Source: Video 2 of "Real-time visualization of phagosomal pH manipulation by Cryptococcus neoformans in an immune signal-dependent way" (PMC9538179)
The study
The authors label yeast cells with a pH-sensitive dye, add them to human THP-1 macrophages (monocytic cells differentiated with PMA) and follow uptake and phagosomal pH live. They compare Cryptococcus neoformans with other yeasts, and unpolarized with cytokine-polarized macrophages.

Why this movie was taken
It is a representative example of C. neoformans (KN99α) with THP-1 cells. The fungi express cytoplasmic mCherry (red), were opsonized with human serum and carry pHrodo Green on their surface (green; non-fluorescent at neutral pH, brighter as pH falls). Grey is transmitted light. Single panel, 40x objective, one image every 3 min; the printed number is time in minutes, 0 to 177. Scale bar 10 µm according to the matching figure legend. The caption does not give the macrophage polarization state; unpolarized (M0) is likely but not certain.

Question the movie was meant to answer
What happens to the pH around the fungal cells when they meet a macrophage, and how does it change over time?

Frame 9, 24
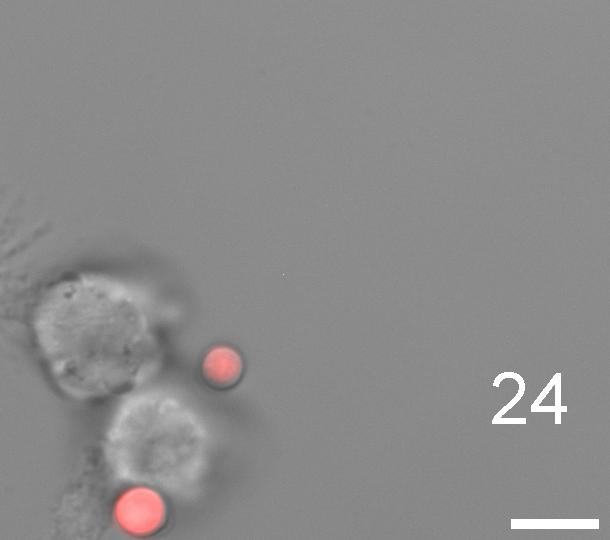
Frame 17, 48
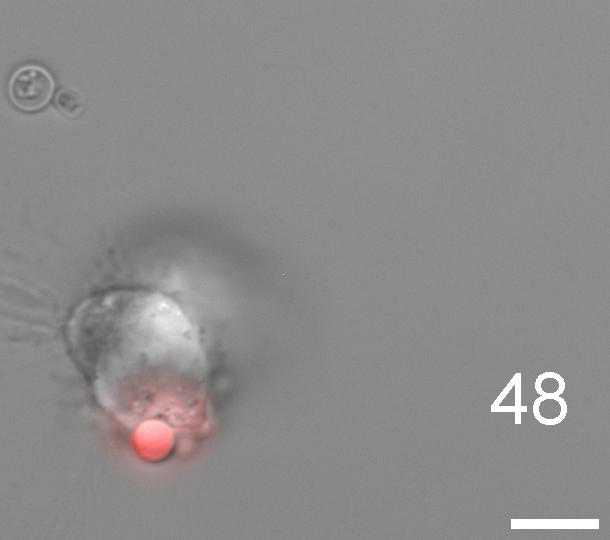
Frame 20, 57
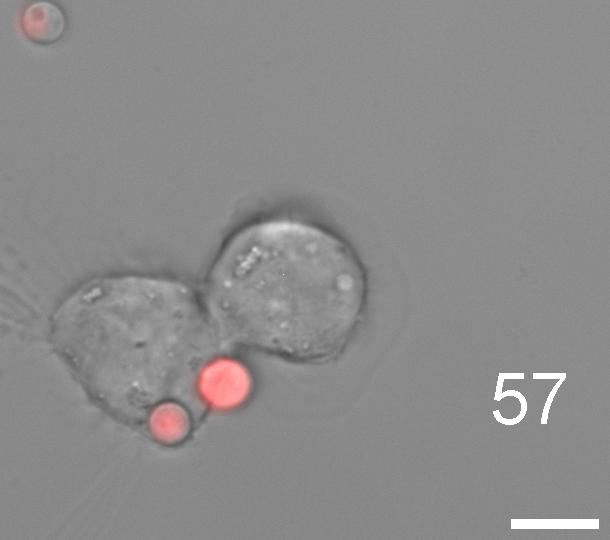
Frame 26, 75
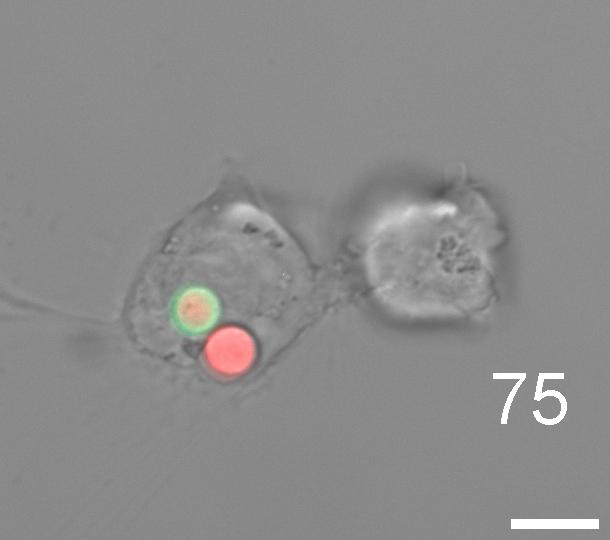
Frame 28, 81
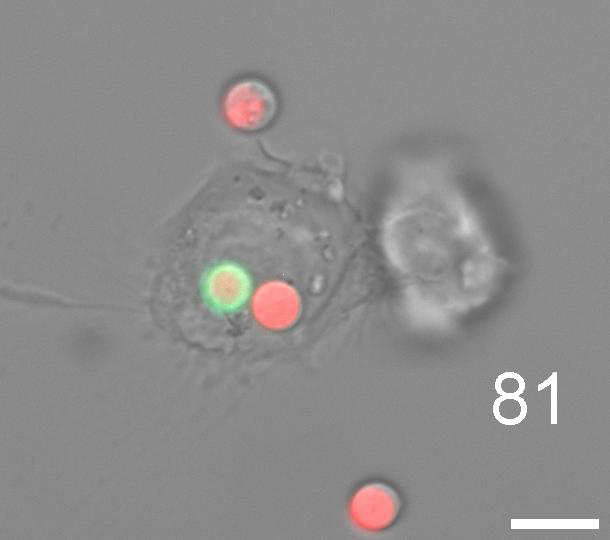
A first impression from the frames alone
Surface-held prey appears to pass from one macrophage to another, and only the second cell acidifies it. Seen: the larger yeast contacts the lower macrophage by clock 24 and travels with the cell pair for about 30 min without pHrodo. It then sits at the junction at 54, stays against the left-hand cell as the other moves off, and is enclosed by 72–75. Inference: the first carrier bound but did not internalize it, and the second cell took it over. This would be a transfer that never passes through an acidic phagosome, unlike the reported lateral transfer of internalized cryptococci. Cell identities are uncertain while the cells overlap out of focus.

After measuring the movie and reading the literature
Yeast seen with one macrophage, eaten by another
In one event in one movie, a Cryptococcus yeast that first touched and moved with one macrophage ended up, with no acid signal, against a neighbouring macrophage that swallowed and acidified it; a true handover is not proven, and ordinary competition for prey stuck to a cell surface is enough to explain it.

This rests on one yeast in one movie, with no further case in five other movies. The decisive tests (z-stack, external-yeast stain, two-colour macrophages) cannot be run on this file, so a handover is not established.

What is seen: at clock 21-24 the larger yeast touches the lower macrophage (L) and is 95-150 px from the upper one, U. Between 33 and 51 min it goes out of focus together with L, its blurred half-radius rising from 24-28 to 38-48 px, and regains focus with L by 54-57, while U stays sharp. At 54-57 it lies in the notch between the cells. L then moves off, the gap opening from 16 to 110 px by 66, and the yeast stays with U and lies inside U's outline by 72-75. Its pHrodo is at background until 78 and rises from 81; the same measurement detects the small yeast from 69.

What speaks against carriage by L: in 8 of 8 frames from 36 to 57 the yeast is 1-4 µm outside L's fitted body, and from 42 it already touches or overlaps U. At 27-30 it projects inside L's blurred outline, so a brief stay in L is not excluded. L passes over U at 45-51; identities there are inferred from L's granule cluster and the small yeast that remains on U.

The simplest account is opsonized prey within reach of two neighbours and engulfed by one. The notch-to-green delay, 21-24 min, fits the paper's 22.8 ± 12.7 min after uptake. Absence of pHrodo does not place the yeast outside L: 26.2% of events in unpolarized cells never acidify. Why U and not L ate it is untested.

Non-green yeasts also stay at a macrophage's edge for an hour or more in Videos 4 and 8, which makes surface holding unremarkable. In Video 3 a clump is shared between cells, too early to assign direction.

I found no mention of the event in the paper; Figure 1B prints stills of this movie with the larger yeast undescribed. The nearest known result is lateral transfer between macrophages, with related work; those concern prey already ingested. All that is left as new is a possible transfer before ingestion, on a single ambiguous event.

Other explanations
(a) Chance neighbours, no carriage (about 20%): L only touched or pushed Y, and U bound it from about 36-42. For: 8 of 8 frames at 36-57 with Y outside L's body and near or on U. Against: Y goes out of focus with L at 33, still 21 px from U.
(b) L internalized Y into a non-acidic compartment and released it, that is lateral transfer or non-lytic exocytosis and re-uptake (about 8%). For: Y projects inside L at 27-30. Against: Y is mostly outside L's outline at 24 and outside again from 36; published transfers are rare (about 2%) and start from yeast already internalized.
(c) Identities swapped during the overlap at 45-51, so the same macrophage held Y throughout (about 10%). For: the cells overlap out of focus. Against: the granule cluster goes with the right-hand cell; the small yeast and the left-hand retraction fibres stay with the left-hand cell (by eye).
(d) Imaging artefact (about 2%). Green is at background before 81 while the positive control responds.

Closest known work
Nearest: PMC1976318 (opened in passages), lateral transfer of C. neoformans between macrophages. Same: yeast changes macrophage at cell contact, donor moves away (4 of 177 human primary macrophages). Differs: the donor had internalized the yeast in a membrane-bound compartment, and the authors argue against simple attachment. Left as new: only the possibility that prey never ingested by the first cell changes hands, on 1 unproven event.
PMC1988836 (opened in passages): cell-to-cell spread in about 2% of infected macrophages, after phagocytosis and with apparent fusion.
PMC9302974 (opened in passages): Dragotcytosis, exocytosis then phagocytosis, from acidic and/or oxidative donor phagolysosomes. Here no acid signal was seen before the second cell.
PMC6746390 (opened in passages): neutrophil-to-macrophage shuttling; also notes particles apparently deposited outside by a neutrophil and then taken up by a macrophage, close in logic but after phagocytosis.
PMC3809565 (not opened; abstract opening): Candida with two phagocyte types present.

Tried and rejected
Neighbour glow as false green on Y: the full-ring p95 rises from 72 min, but the half ring facing away from the small yeast stays at background until 81. Automatic red segmentation merged the two yeasts at 42-54, so centres there are hand-set. Rigid attachment of Y to L's body: rejected, since the gap goes from overlap to +38 px. Other movies were checked on sampled frames only, apart from Video 3 early frames. Searches for competition over surface-bound prey gave no direct match; this is a title and abstract search and not proof of absence.

